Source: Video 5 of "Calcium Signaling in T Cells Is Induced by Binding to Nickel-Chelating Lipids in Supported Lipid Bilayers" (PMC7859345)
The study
The authors let Jurkat T cells (a human T-cell line) expressing non-signalling rat CD48 settle on supported lipid bilayers on glass. They vary the amount of nickel-chelating lipid, DGS-NTA(Ni), used to anchor His-tagged proteins, and the proteins anchored to it, and record calcium in the cells.

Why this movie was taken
It is one of the conditions with a protein ligand on the bilayer. The bilayer contains 5 wt% DGS-NTA(Ni) and carries 322 molecules per µm² of rat CD2, which binds CD48. It was not blocked with BSA. Cells are loaded with Fluo4-AM (grey, brighter when intracellular calcium rises); CD2 is not shown in this channel. Single panel, epi-fluorescence, 10x objective. Recording starts when cells are added: 150 frames over 750 s, about 5 s apart. Scale bar 50 µm.

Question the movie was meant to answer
Does calcium change in cells after they reach this surface, in what share of them, and how long after landing?

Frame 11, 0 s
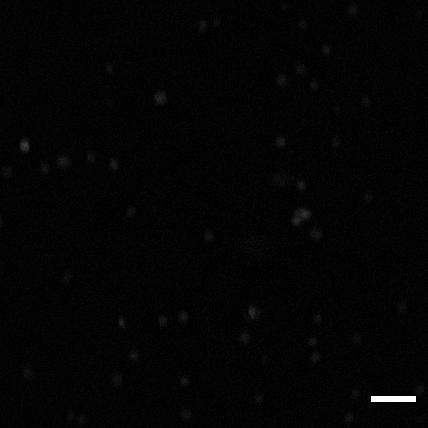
These Jurkat T cells are settling onto a fluid lipid bilayer that holds rat CD2, the binding partner of the rat CD48 they express. CD2–CD48 binding should pull the two membranes close together without CD48 itself signalling, and the background lists no T-cell receptor (TCR) ligand. In T cells generally, TCR phosphorylation by Lck recruits ZAP-70 and activates PLCγ1. The resulting IP3 empties the ER calcium store, and STIM1 then opens ORAI1 channels so that calcium flows in. Close contacts can also exclude the large phosphatase CD45, which may tip receptors into signalling without ligand. The experiment asks whether landing here is enough to start that cascade. As the bilayer is unblocked, nickel-lipid may also stick to cells directly, so a response would not by itself prove that CD2 caused it.

Most cells are now at low calcium: the roughly 45 to 50 scattered cells are barely visible until the frame is brightened. A few, including a small cluster right of centre, are brighter, but one frame cannot separate raised calcium from greater dye loading, damage or overlapping cells. Two diffuse patches are probably cells still above the focal plane, while many compact ones are already at or near the surface. Fluo-4 cannot show whether CD2 has bound.

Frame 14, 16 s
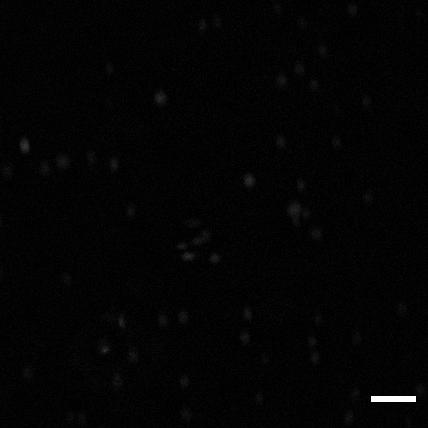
More cells are still arriving, and those already down have not yet raised calcium. Most settled cells hold position and stay as dim as at 0 s, while others drift past in the same general direction, carried by residual flow from cell addition. This is far too fast for crawling: one apparently covers well over 100 µm. Settled cells resist the flow, suggesting they are attached, through CD2–CD48 or perhaps nickel-lipid, though flow is also slowest beside the glass.

Both diffuse patches sharpen as they drift, supporting cells sinking into focus: one becomes a single bright cell and the larger a loose group of about five or six. Their brightening is best read as focusing, not calcium entry. In the cluster, cells also shift and separate slightly, so its brightness partly reflected overlap. These late arrivals are useful because their contact can begin no earlier than about now, giving a starting point for any delay to a response.

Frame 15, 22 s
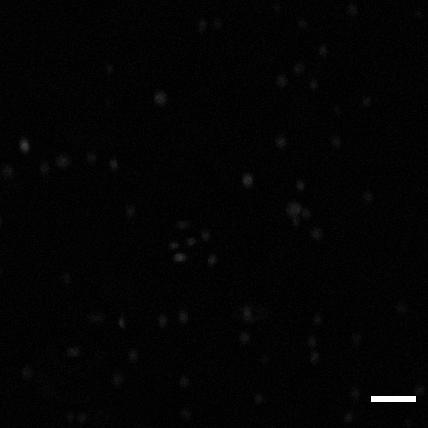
Some of the late arrivals are now coming to rest, still without raising calcium. In the loose group of six, the two cells on the side the flow comes from have nearly stopped, moving only 1–3 µm, while the other four drift on by about 10 µm and the group spreads out. Such uneven stopping fits cells touching down and attaching one by one, probably through CD2–CD48, though nickel-lipid adhesion or slower flow beside the glass could also slow them. A cell lower down still travels roughly 35 µm in this interval and a nearby blurred one about 14 µm, so both probably remain above the bilayer.

Settled cells hold position and the brighter ones show no clear rise, so nothing here looks like a calcium response. A lag is expected if close contacts trigger receptors, because phosphorylation must build up before the ER store is released. For the two stopped cells, probable landing can now be placed at about 16–22 s.

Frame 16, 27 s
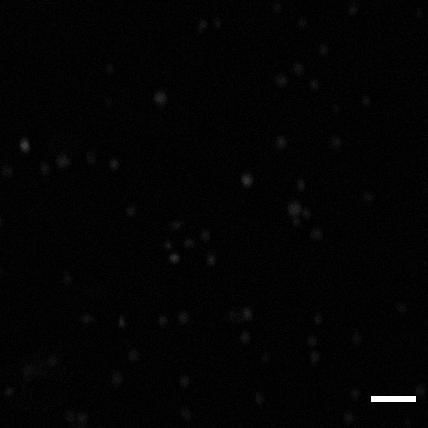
More of the late arrivals are slowing as they reach the bilayer, and none has yet raised calcium. In the loose group of six, the two cells that had nearly stopped now move no more than about 1 µm, which supports their landing at 16–22 s. A third slows from about 7 to 2 µm per interval and is probably touching down now, while the remaining three still drift 6–7 µm. The brightest drifter, stretched along the flow at 22 s, now looks round, so that shape was motion blur rather than polarisation.

Below them, a blurred cell drifts about 11 µm and sharpens as it nears the surface. A fainter one apparently passes a stationary cell, covering nearly 30 µm, so delivery continues.

The two landed cells stay dim about 5–11 s after probable contact, and earlier settlers show no clear rise. That is still too early to call them non-responders, since receptor phosphorylation and store release could take longer.

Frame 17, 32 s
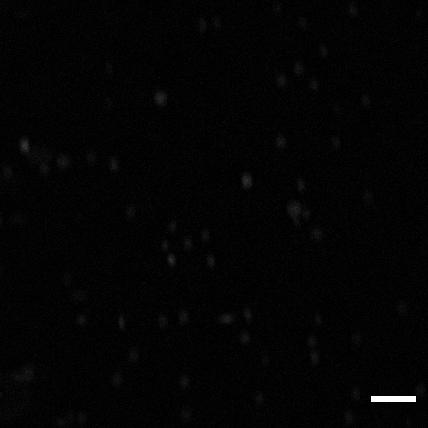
The late arrivals are still losing speed one after another as they reach the bilayer, with no sign of a calcium rise. In the loose group of six, the two cells that landed at 16–22 s stay within about 1 µm, the third slows from about 3 to 1.5 µm per interval, and the last three slow from 6–7 to about 3–4 µm. Graded slowing of this kind fits cells entering slower fluid near the glass and then forming their first adhesive contacts, probably through CD2–CD48. Below them, two cells still drift roughly 6–9 µm, and new blurred cells are coming in near the edge, so landing remains staggered.

Nearly every cell, settled or not, looks stretched along the same axis and slightly dimmer, which indicates image smear rather than polarisation or falling calcium. The two landed cells remain low about 10–16 s after probable contact, still too early to exclude a delayed response.

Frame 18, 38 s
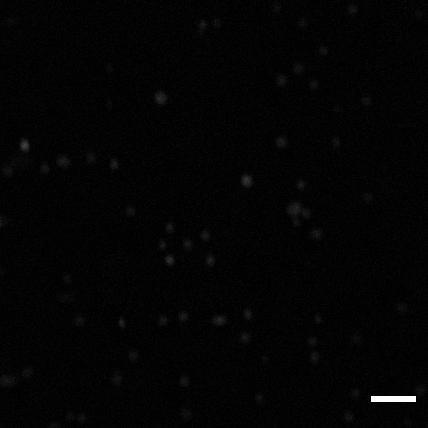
Most cells within reach of the bilayer are now held in place, and calcium still shows no clear rise. In the loose group of six, the two cells that landed first and the third that followed now move less than about 1 µm. The other three have slowed only a little further, to about 2–3 µm per interval, so they are near the glass but perhaps not yet firmly attached. Tethers through CD2–CD48 or nickel-lipid could explain this final braking, though near-wall flow alone might slow the last three.

Below them, one drifter still covers about 9 µm, while fainter blurred cells near the downstream edge move roughly 11–12 µm, probably because they remain higher in the fluid.

Cells are round again, confirming that the shared stretching at 32 s was smear; their slightly sharper look is therefore not calcium entry. The first two landers remain dim about 16–22 s after probable contact, which still leaves room for a delayed response.

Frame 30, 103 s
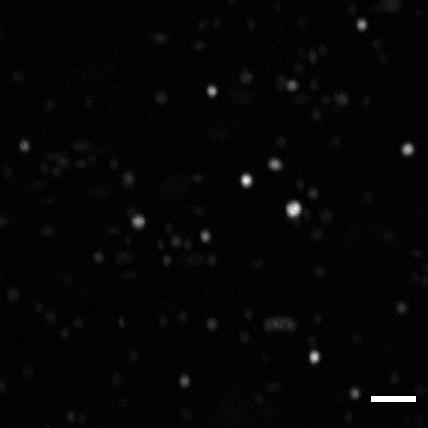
Individual cells have now begun to raise calcium abruptly, while most settled neighbours remain low. Two stationary cells jump between 59 and 70 s. The brightest cell of the original cluster follows by 81 s, and others switch on between 81 and 103 s, so at least six cells that had settled by 38 s have responded. They brighten in place, ruling out focusing, and each rise takes no more than about 11 s. This fits ER store release; persistence in several cells suggests ORAI1 entry sustains it, while one early responder is already declining.

One of the first two landers in the group of six brightens at about 70–81 s, roughly 50–65 s after probable contact; its partner stays dim. The scattered timing fits each cell crossing a signalling threshold separately, perhaps through ligand-independent TCR triggering where the membranes are held close. Nothing here tells CD2–CD48 contacts from nickel-lipid contacts, and the same study's recording of a ligand-free bilayer with the same nickel-lipid content shows similar scattered rises, so CD2 is not needed for them.

Several newcomers are already bright while drifting, so their calcium or dye level may have been high before landing.

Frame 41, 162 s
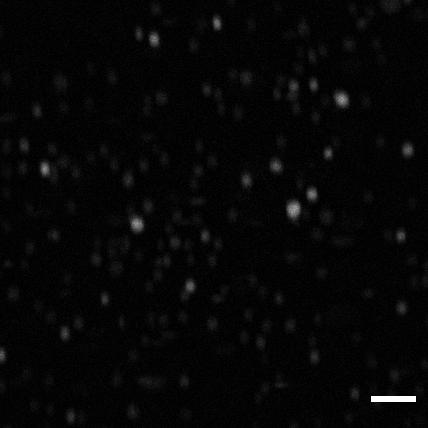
Calcium signalling is recruiting more cells one at a time, and early responders are diverging. At least five cells that were settled and dim at 103 s switch on in place: one large and one smaller cell by 113 s, one between 103 and 124 s, and two more between 140 and 151 s. Such scattered onsets still suggest independent threshold crossing rather than a signal passed between neighbours.

Several cells bright at 103 s fade steadily to near their neighbours' level, probably as SERCA and plasma-membrane pumps outpace weakening entry. The brightest cell of the original cluster falls more slowly, losing about a third of its signal since 103 s, which fits continued ORAI1 entry. A large cell that drifted in already bright at about 76–92 s stays flat instead. It never showed a rise here, so heavy dye loading, damage or calcium raised beforehand explains it as well as signalling. One apparent newcomer, in place by 124 s, peaks at 129–135 s and fades by 151 s; since it dims in place, focusing cannot explain it, so some delays may be short.

Most cells remain low, but many have only recently arrived, so the responding share is not yet final. Shared smear at 162 s exaggerates the latest dimming.

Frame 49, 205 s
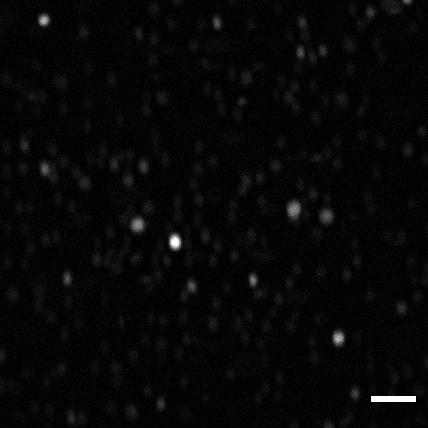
Calcium responses keep starting one cell at a time, while most earlier ones end. Two settled, dim cells switch on between 167 and 178 s and then decline. A third, in place since well before 162 s, rises slightly by 189 s and becomes the brightest cell by 194 s. That stepwise climb may reflect modest store release followed by fuller release or ORAI1 entry, though Fluo-4 alone cannot separate them. Several others rise more weakly.

One newcomer drifts in blurred at 173 s, is in place by 183 s, focused but dim at 189 s and more than four times brighter at 194 s. It does not move during that jump, so its lag may be only about 5–11 s; another arrives already bright and stops by 205 s. Delays therefore vary widely, perhaps with how quickly close contacts form.

Many cells bright at 162 s have faded in place to near baseline, consistent with pumps restoring low calcium as entry wanes. The brightest cell of the original cluster still declines slowly, and the large cell that arrived bright stays flat. Because responses are transient and staggered, counting bright cells at one moment underestimates the responding share.

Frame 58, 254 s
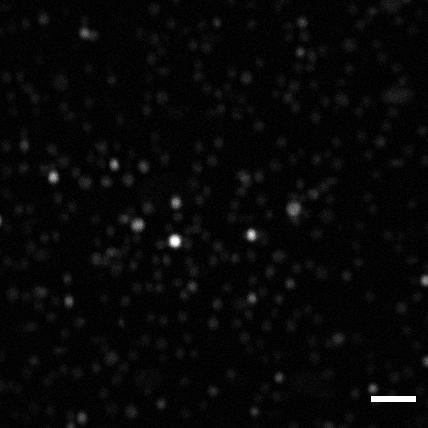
Calcium signalling keeps turning over: new cells fire while most earlier responders shut down, so the bilayer is still triggering settled cells more than four minutes in. At least six stationary, dim cells switch on. Two rise by 216 s, one at 216–227 s, one at 227–237 s and two at 237–248 s. They are scattered among silent neighbours, which again fits independent threshold crossing.

The shut-off differs between cells. One of two large neighbouring responders falls close to baseline by about 227 s, while its partner holds a slowly declining plateau. Two other bright cells fade steadily over the interval, as expected if pumps outpace calcium entry. The brightest cell stays high for at least 50 s, probably through ORAI1, although display saturation could hide a slow decline.

Fresh cells also land: a diffuse one slows and sharpens into a dim, nearly stationary cell by 248–254 s, so its apparent brightening is focusing. Most cells remain low, but late arrivals have had little time to respond.

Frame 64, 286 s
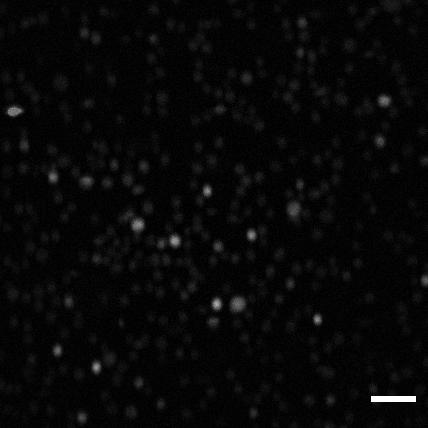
Calcium turnover continues: another set of settled cells fires while most of the earlier responders shut down. At least five stationary, dim cells switch on in place. Two climb between 264 and 275 s, one between 270 and 281 s, one between 275 and 286 s, and a large one begins between 281 and 286 s and may still be climbing. The large one and an already active cell lie side by side but started about 10 s apart. Chance explains that as well as signalling between neighbours, because most adjacent cells stay silent.

The brightest cell now clearly declines from about 264–270 s, so its high phase was finite; store release and ORAI1 entry are probably being overtaken by pumps. Three others fall to near baseline. The large cell that had drifted in already bright stays almost unchanged, so it looks like a cell with constantly high signal rather than a responder. These differences survive at 286 s, when mid-interval smear has cleared.

Two diffuse patches sharpen into bright newcomers, which is focusing, so their calcium at landing cannot be judged.

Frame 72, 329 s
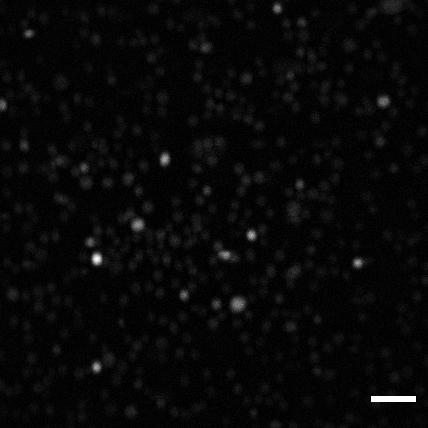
Long-settled cells are still being triggered: the cell that becomes brightest by 329 s had lain in the same place since at least 156 s, so its lag exceeds 170 s. A bright newcomer drifts across it from 302 s as a diffuse patch and comes to rest beside it by 324 s. The settled cell then more than doubles between 324 and 329 s without moving. Landing beside it could have disturbed it or released a local signal, but one coincidence proves neither. The newcomer was already bright on arrival, so its own response cannot be timed.

Other settled cells also keep firing: two rise by 291 s, and two between 313 and 324 s. One of the first pair fades steadily to near baseline by 329 s, fitting store release with little sustained entry, whereas a cell that rose at about 243 s holds its level, probably through ORAI1. The large responder went on rising until 291 s and then slowly declined. One cell fades by about 313 s, then brightens again by 329 s, probably a second release, so counting peaks would overcount responders.

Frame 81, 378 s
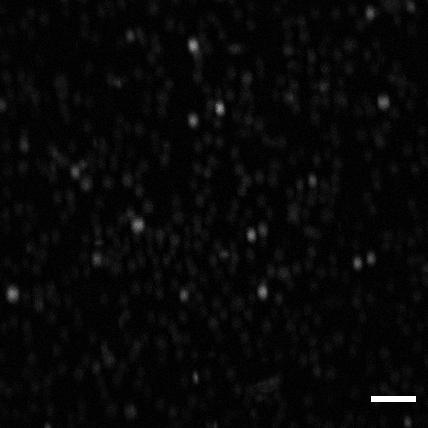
The cell that was brightest at 329 s now shuts down, while other settled cells keep starting. Its signal halves within about 25 s and by 378 s has lost about three-quarters, leaving it modestly above its neighbours. A wait of more than 170 s therefore did not lead to a lasting signal. Store release with little sustained ORAI1 entry would fit, with pumps clearing the calcium.

At least five stationary, dim cells rise. Two switch on between 335 and 345 s, one of them still climbing to 351 s, and both remain high. A third peaks near 367 s and then falls. Another rises over 362–378 s and one between 367 and 378 s. The third sits beside a cell that peaked about 20 s earlier, but most adjacent cells stay silent, so chance remains sufficient.

One large responder falls to near baseline by about 360 s, and a smaller one that rose at about 243 s is only now starting to decline, so entry seems to last longer in some cells. Smear dims the field at 378 s, but these declines were already clear at 367 s.

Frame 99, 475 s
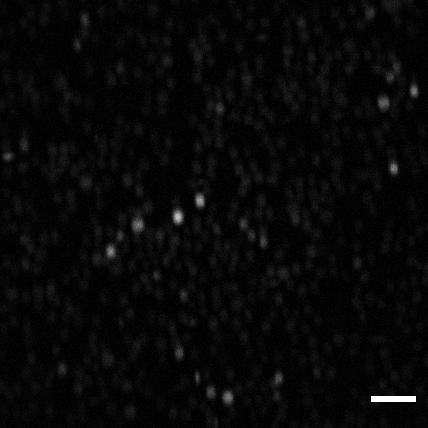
Calcium signalling is turning over rather than building up: new cells keep switching on at scattered sites while earlier ones shut down, so only a small minority is bright at any moment. About two dozen cells rise in place. Among the clearest, one near a constantly bright cell starts by 394 s, two more by 442 s, and the now-brightest cell between 469 and 475 s. Dim cells already lay at the last three positions at 378 s, suggesting lags of over 50 s, probably because threshold crossing at the contact is a rare, chance event.

Shut-off again varies. One strong responder drops from its peak at 378 s to near baseline by 405 s, and another peaks by 410 s and is low by 448 s, as expected for store release with little ORAI1 entry. Two large cells stay bright and flat, but both had drifted in bright, so they are no evidence of a sustained response to the bilayer.

In one group, two cells beside a fading responder fire in turn, by 415 s and 432 s. Local signalling is possible, but the many silent neighbours keep chance plausible.

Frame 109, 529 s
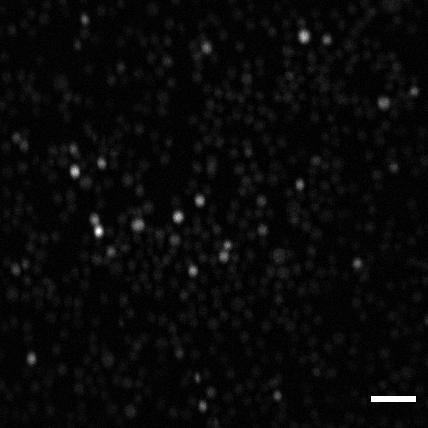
Calcium is now pulsing in one cell, while others start faster than before. The cell that became brightest at 475 s dims by 486 s, peaks again at 502 s, dips at 513–518 s and is high at 529 s. The constantly bright cell near it stays steady, so this is not lamp flicker. The roughly 27 s repeats suggest cycles of ER release and SERCA refilling, perhaps driven by IP3-receptor feedback, though sparse sampling leaves the period uncertain.

At least nine scattered cells light up between 496 and 513 s, more than in most earlier steps. More settled cells running the same lottery could explain this without a shared trigger. In one adjacent pair, the second cell fires about 20 s after the first, between 523 and 529 s, and becomes the brightest. In another pair both cells start within one interval, 507–513 s, and one merely climbs more slowly, so no order can be read. Silent neighbours still abound.

Several responders fade, and the two large cells that arrived bright are unchanged. Most cells remain low.

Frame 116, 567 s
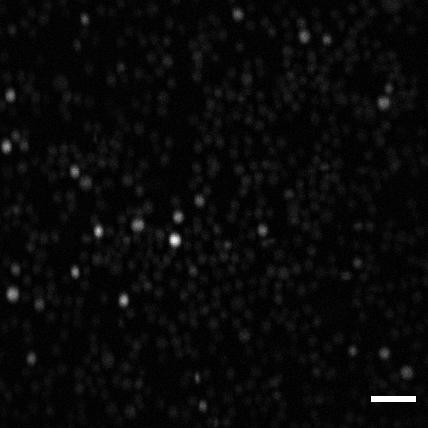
Calcium signalling is still turning over, with fresh cells starting as the previous set shuts down, and at least one cell is firing for a second time. At least five settled, dim cells switch on in place. One jumps between 529 and 534 s, becomes the brightest by 540 s and stays high to 567 s, probably through ORAI1 entry. It is the same stationary cell that was brightest from 194 to 270 s and had returned to baseline by about 310 s, so its stores refilled and its trigger recurred. Others rise by 545 s and 556 s, and a large cell near the edge climbs more slowly, from about 556 to 567 s, perhaps because release is gradual. Most start beside silent cells.

The new brightest cell lies near the pulsing cell, which dips at 540–550 s and peaks again at 561 s, about 32 s after its 529 s high. Its neighbour stays high through that dip, so the two rhythms are not coupled.

Several responders fade to near baseline, including the first cell of the pair whose second fired at 523–529 s; that second cell declines more slowly. Two large cells that arrived bright are unchanged. A few cells first bright at 567 s may be newcomers, so I cannot assign them a lag.

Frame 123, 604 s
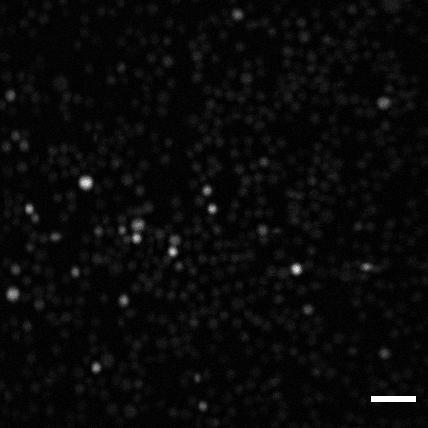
Calcium signalling keeps turning over, and the bilayer is still triggering cells about ten minutes in. One large cell, only slightly raised at 572 s, becomes the brightest in the field by 577 s without moving, then slowly declines but is still high at 604 s. A jump within one interval fits regenerative IP3-receptor release from the ER, with ORAI1 entry probably sustaining the signal. At least seven others light up by 583–604 s, several within about 5 s, though I cannot date their landing.

Several of these starters touch a bright or fading cell: two beside a large cell that arrived already bright, by 583 and 594 s, and one at 594–599 s beside the previous brightest cell as it fades. Local signalling deserves testing, but crowding makes such pairings likelier by chance, and most neighbours stay silent.

The pulsing cell dims by 577–583 s and stays at baseline to 604 s, so its cycling seems to have stopped. Many other responders fade in place, while the two large cells that arrived bright are unchanged.

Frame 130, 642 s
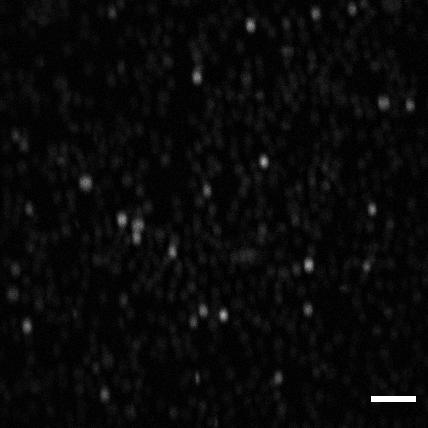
Calcium turnover continues without building up: the settled population keeps supplying new responders while most earlier signals end. Over a dozen cells light up in place. One climbs from dim at 604 s to one of the brightest cells by 615 s and stays high to 642 s, probably through ORAI1 entry. Another, beside a still-bright responder, is up by 610 s but nearly back to baseline by 637 s, as expected from store release with little sustained entry.

Three cells within about 35 µm start at 621–631 s. A strong responder at 626 s touches a cell that has been constantly bright since it arrived, and elsewhere the neighbour of the cell fading since 604 s fires by 637 s. Such clusters keep local signalling worth testing, but isolated cells also fire, including one at 637–642 s, and most neighbours stay silent.

The large cell that was brightest at 604 s loses much of its signal by 637 s, a sharp frame, so the fall is not smear: its entry has probably waned and pumps now dominate.

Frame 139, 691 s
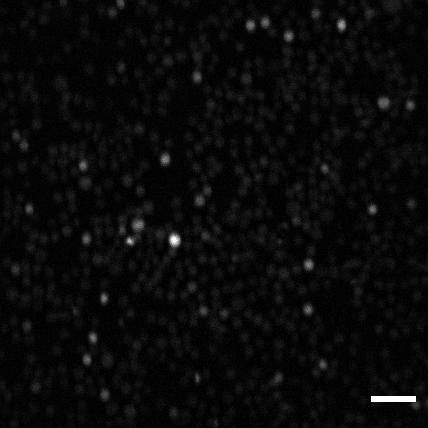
Calcium turnover continues: new cells replace a set that is shutting down, still without building up. More than ten settled cells light up in place. The now-brightest cell rises slightly by 674 s, strongly by 680 s and further by 685 s, while the cell touching it fades. It is the same stationary cell that was brightest from 194 s and again from 540 s, so it is firing for a third time. The stepwise climb again suggests modest ER release followed by regenerative release or ORAI1 entry.

Other starters also sit beside active cells. One cell brightens by 653 s and its neighbour by 669 s, as the first fades, and a small cell beside a constantly bright cell fires between 685 and 691 s. Local signalling stays possible, but isolated cells also fire and most neighbours stay silent.

Another responder falls to near baseline by 653–664 s and rises again by 669–674 s. Smear would dim it then, so this is probably a second release. A large responder declines to near baseline by 674 s, as expected if pumps overtake waning entry, while the two large cells that arrived bright stay unchanged.

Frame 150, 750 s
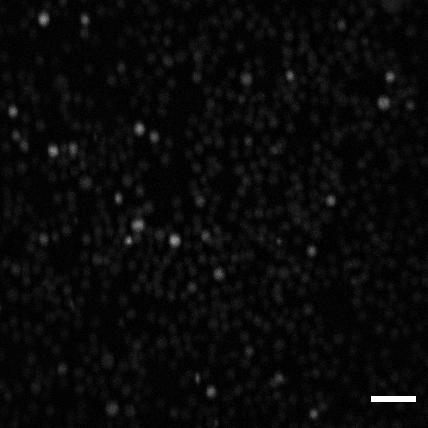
Calcium signalling is still turning over as the recording ends: new cells fire in place while most of the 691 s responders shut down. More than ten switch on, including two neighbours that rise one after the other by 712 and 723 s, a lone cell at 723–728 s that is already falling by 739 s, and another nearby pair rising together at 728–739 s. A shared start within one sampling step gives no order for cell-to-cell signalling, and nearby cells stay silent.

The brightest cell, on its third response, declines slowly. Two large cells stay bright as they have since they drifted in, so they probably differ in dye, health or prior calcium rather than in their response to the bilayer. Most others return to near baseline, as pumps would produce.

So cells on this surface do raise calcium, with lags from roughly 5–10 s to several minutes. Only about 40 of nearly 700 are bright now, but about a quarter have fired at some time. CD2 is probably not the trigger: in the same study's recordings, a ligand-free bilayer with the same nickel-lipid content gives nearly as many responders, and a BSA-blocked one with far more CD2 gives few.

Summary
Jurkat cells settle onto an unblocked bilayer carrying CD2. CD2–CD48 binding, and perhaps nickel-lipid, should hold the membranes close. Exclusion of CD45 from such contacts might trigger TCRs without ligand, leading through PLCγ1 and IP3 to ER calcium release and ORAI1 entry. The movie shows only the calcium output.

From 0 to 38 s, cells drifted in, slowed and stopped, with calcium low in most. Between 59 and 103 s, at least six settled cells brightened abruptly in place. New cells then fired at scattered sites until 750 s, as delivery raised the population from about 50 to nearly 700. Most signals were transient: half of those whose decline was recorded had fallen halfway within about 32 s of the peak, fitting store release cleared by pumps. Slower ones, such as the cluster cell that fell by half over about 90 s, may involve ORAI1. Two large cells stayed bright for minutes, but both drifted in bright and never rose here, so they are not responses. Only a small minority was bright at once. The chance of firing per cell stayed roughly constant with time since landing, which fits each cell crossing its own threshold by chance.

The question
Largely answered for this recording. Calcium does change: stationary cells rise at least 2.5-fold in place. Of about 810 cells followed, about 200 (25%) did so, and 32 of them more than once. Allowing for late arrivals, about 21% fire within 300 s of landing. The median lag among responders is about 220 s, the middle half spanning about 75–330 s. Single cells range from about 5–11 s (a newcomer at 194 s) through 50–65 s (one followed from landing) to more than 170 s (the brightest cell at 329 s). Arrival in focus only approximates contact, and some cells arrived already bright. If 150 frames span 750 s, the interval is 5.0 s rather than the labelled 5.4 s, so lags would be about 7% shorter.

CD2 is probably not the trigger. By the same measure in the study's other recordings, about 20% of cells respond on a ligand-free bilayer with the same nickel-lipid content. About 40% respond at 10 wt% with 1236 CD2 per µm², and about 65% on OKT3-coated glass, with a median lag near 110 s. Only about 5% respond on a BSA-blocked 10 wt% bilayer with 2321 CD2 per µm². The unblocked nickel-lipid surface is thus enough, and CD2 contacts alone do little. These are single recordings, and cells reached the blocked bilayer later, though its rate per cell and unit time was also about a quarter of that here.

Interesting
1. Some cells fire repeatedly. One stationary cell rose at 194, 534 and 680 s, returning to baseline between; another fired at about 280, 329 and 399 s; a third pulsed every 25–35 s from 475 to 561 s, then stopped. Cells may differ in store refilling or IP3-receptor feedback. I am confident in the repeats, less so in the period. Test with 1 s imaging, ORAI1 block and calcium removal.

2. Neighbours sometimes fire in sequence, but close pairs of onsets (12 within about 16 µm and 43 s) were not clearly more than the roughly 8 expected when onset times are reassigned at random among cells. Local signalling, perhaps ATP, is therefore neither shown nor excluded. One settled cell fired just as a newcomer landed beside it, so contact could also matter. Test with apyrase or sparse seeding.

3. Settled cells stay put, typically shifting less than 2 µm over five minutes or more, whether bright or silent, so holding a cell in place is not sufficient for a response. How nickel-lipid triggers some cells is open: it may bind surface proteins directly, including the TCR, or widen contacts that exclude CD45. Confidence is moderate that the unblocked surface matters, low for the mechanism. Test by imaging contacts, TCR and CD45 alongside calcium, varying BSA block and CD2 separately at one nickel-lipid content.

